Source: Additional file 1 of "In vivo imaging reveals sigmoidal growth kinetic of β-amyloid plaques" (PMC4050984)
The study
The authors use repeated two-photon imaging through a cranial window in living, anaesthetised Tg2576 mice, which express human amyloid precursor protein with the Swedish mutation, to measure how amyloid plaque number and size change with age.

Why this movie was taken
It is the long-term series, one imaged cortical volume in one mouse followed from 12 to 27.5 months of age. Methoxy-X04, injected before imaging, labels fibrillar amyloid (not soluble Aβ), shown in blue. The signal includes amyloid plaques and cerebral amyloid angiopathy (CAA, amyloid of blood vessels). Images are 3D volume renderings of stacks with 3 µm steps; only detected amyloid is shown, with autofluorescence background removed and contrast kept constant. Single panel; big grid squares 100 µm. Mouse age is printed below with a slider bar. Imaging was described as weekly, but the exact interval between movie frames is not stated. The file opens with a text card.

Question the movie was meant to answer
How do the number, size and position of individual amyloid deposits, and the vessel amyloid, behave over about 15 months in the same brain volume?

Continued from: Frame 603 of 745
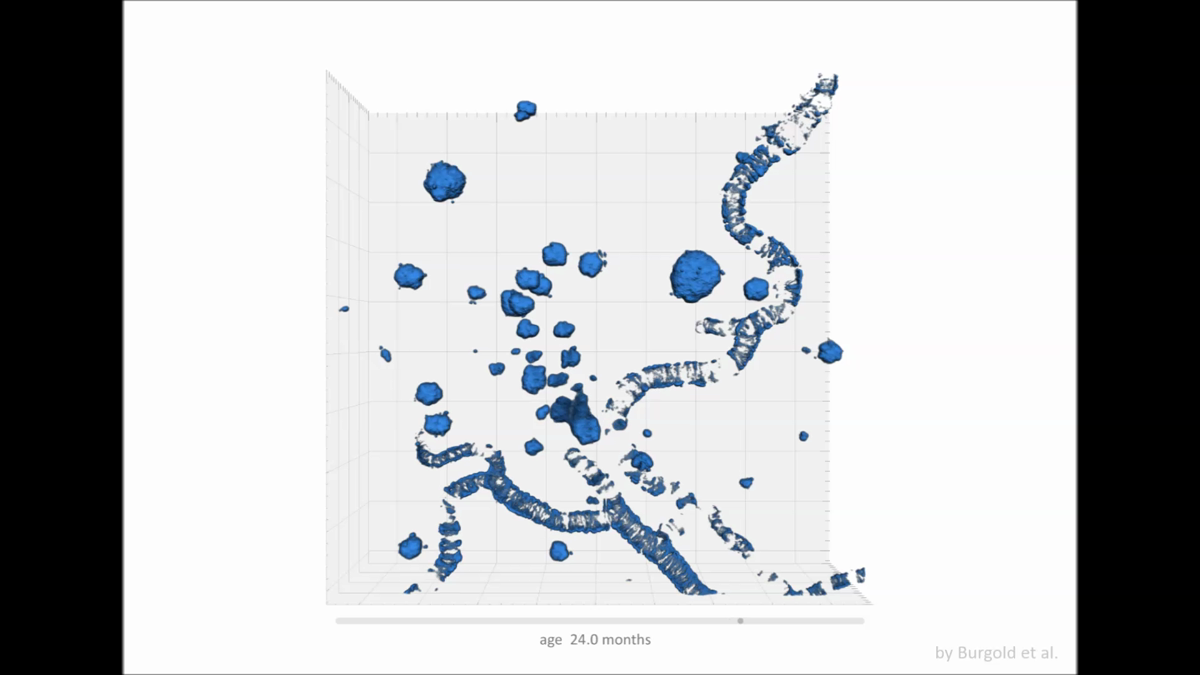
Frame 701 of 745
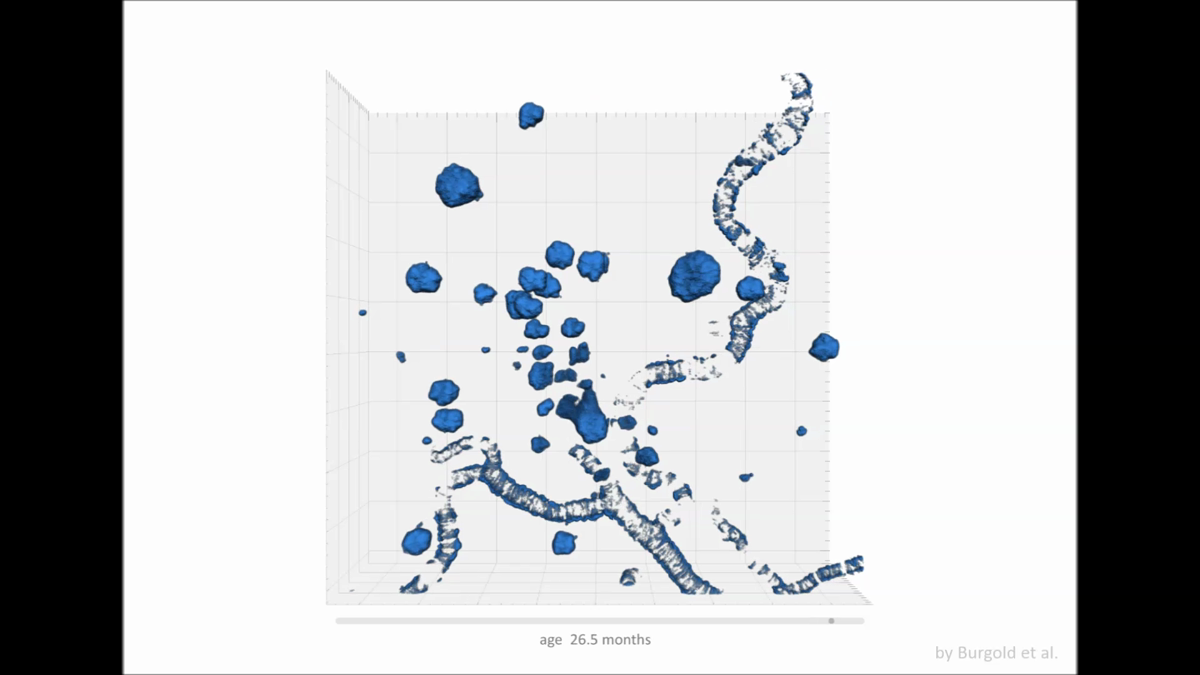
Plaque growth slows across sizes between 24.0 and 26.5 months: most tracked mid-sized and large plaques gain only about 5-12 µm, roughly half of what they gained in the preceding interval of equal length, and the isolated large one stays near 102-106 µm. Limited Aβ supply or microglial restriction could slow growth at many surfaces together, and a levelling of detection gain would look similar. In APP/PS1 mice, depleting microglia enlarged plaques by about 13% in a week (PMC5468952). Few new rounded deposits appear, and several of the smallest barely change, so growth of old plaques still dominates.

The central mass is largest at 24.9 months; from 25.6 its original lobes narrow and pull apart, while the former satellite stays broad.

Vessel amyloid diverges by site. The third vessel's outer end fills into a more continuous banded sleeve, and a curved patch near the lower edge, distinct by 24.9 months, probably marks another vessel wall. The winding artery's side branch and inner end grow sparser over several sessions.

At 26.5 both main arteries thin along most of their length, by about a fifth to a quarter, while plaques change by only a few micrometres. The winding artery also shifts by about 20 µm relative to the isolated plaque between 26.1 and 26.5, so altered tilt or coverage of surface vessels is likelier than rapid clearance, but the slower thinning remains unresolved.

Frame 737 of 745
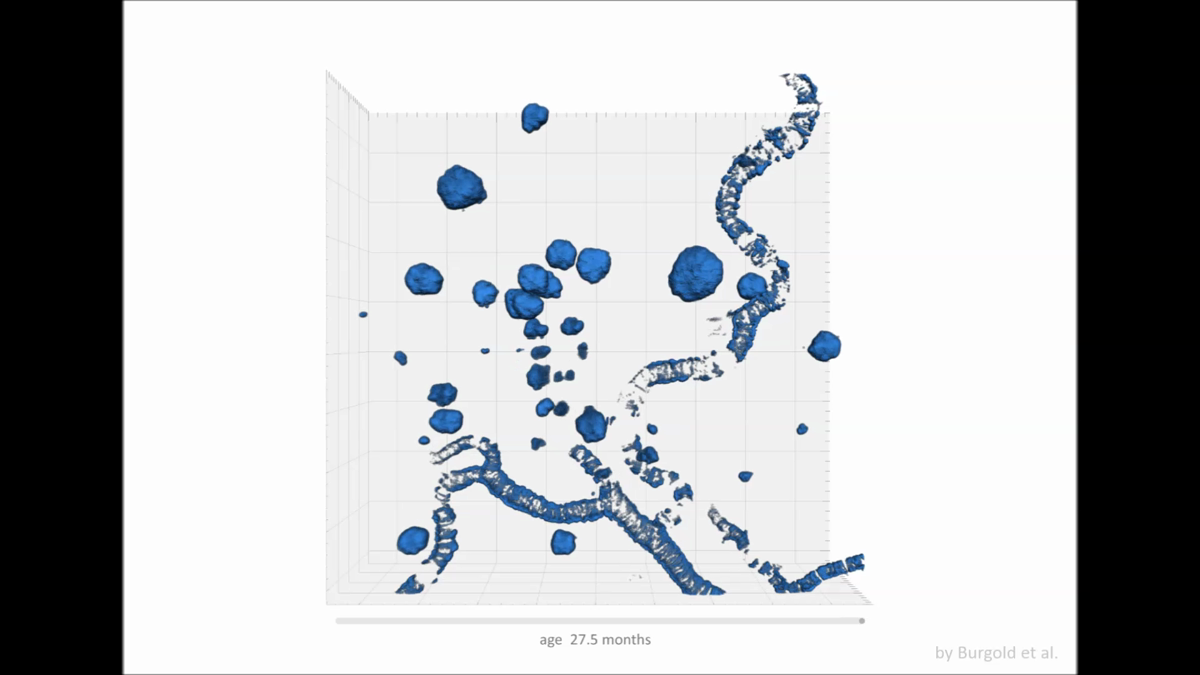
Most plaques hold steady or creep outward in this last month while their positions stay fixed. The isolated one reaches about 110 µm, so its growth has slowed without clearly stopping. No convincing new plaque appears.

The central mass loses most of its original lobes between 26.5 and 27.0 months. One lobe is already a separate small deposit at 26.8 and is about 30 µm across at the end. The rounded body left beside it, about 60 µm across, lies where the baseline satellite grew, and not at the original plaque's site, so the speck of 12.2 months has outlasted most of the founder it once adjoined. Nearby small deposits shrink over the same sessions while distant plaques stay well detected. Local clearance is possible, but those that shrink most are shaded darkest, which may mark depth, and this region has lost and regained signal repeatedly, so poorer deep detection is likelier. The fused outline I described probably held at least two plaques at different depths.

Both main arteries partly refill by 26.8, supporting altered coverage over clearance at 26.5. The curved lower patch vanishes at 27.5, near the volume's edge.

Overall, four deposits have become about 35, mostly enlarging in place, while arteries gained near-continuous amyloid sleeves.

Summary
Neurons expressing Swedish-mutant human APP release excess Aβ, some of which forms stable fibrils in the parenchyma or in artery walls. At 12.2 months Methoxy-X04 detected only four deposits. New sites crossed the detection limit mainly between 12.4 and about 16 months, while established plaques enlarged in place. Specks along vessels, faint from 15.0 and clear by 16.1 months, filled into banded arterial tubes by 18.7 months, then into nearly continuous sleeves by 21.5-22.8 months. The bands probably follow gaps between smooth muscle cells.

Later, growth of existing plaques outweighed seeding. One isolated plaque widened from about 25 µm to 50 µm at 16.1 months, about 100 µm at 24.0 and 110 µm at 27.5, when roughly 35 plaques were present. Tracked plaques mostly gained 15-20 µm between 21.5 and 24.0 months but only about 5-12 µm over the next 2.5. A growing fibril surface that keeps capturing Aβ would explain the persistence. Several sudden losses, at 13.1, 15.0-15.2, 17.5, 18.7 and 20.3 months, reversed in place, so they were probably detection failures and not clearance.

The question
The movie answers partly. Number rises, with the clearest seeding early (frames 121-315). Most plaques enlarge for months and stay fixed relative to one another (frames 315, 603 and 737), apart from small shifts in how the volume is aligned; the winding artery moves about 20 µm relative to the plaques around 26.3 months. Vessel amyloid starts as separate foci, spreads along arteries and infills (frames 315-511), then remains uneven.

Plaque widening slows after about 24 months across several sizes, but whether Aβ addition or detection sets this is unclear. Detection varied between sessions, small deposits near threshold could be missed, and touching plaques complicate counts. The central founder plaque is mostly lost from view by 27.0-27.5 months while its former satellite remains as a rounded body; real loss or poorer deep detection is unresolved. This is one volume in one mouse, measured only from the projected outlines.

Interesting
1. Plaques of similar starting size diverge. At 16.1 months two deposits near the right edge were both about 13 µm; by 27.5 one was about 60 µm and the other about 20 µm. Local Aβ supply or microglial restriction could differ; in APP/PS1 mice microglial depletion enlarged plaques by about 13% in a week (PMC5468952). The divergence is fairly certain, the cause unknown. Image labelled microglia and neurites alongside Methoxy-X04, then deplete microglia.

2. Plaques cluster in a loose column between the isolated and central plaques, while tissue elsewhere stays sparse. Spreading seeds, local neuronal activity or a deeper vessel could favour this region; in APPPS1 mice 22% of new plaques arose within 40 µm of an existing one (PMC3722456). I am moderately sure of the clustering, though projection may exaggerate it. Test it with three-dimensional spatial statistics across mice and vessel labelling.

3. Arteries differ: the lower branched vessel becomes densely coated, while the third vessel and parts of the winding artery stay patchy. Drainage, pulsation or smooth muscle loss could explain this; I am moderately sure, because depth coverage varied. Image smooth muscle, vessel motion and tracer clearance in the same arteries.

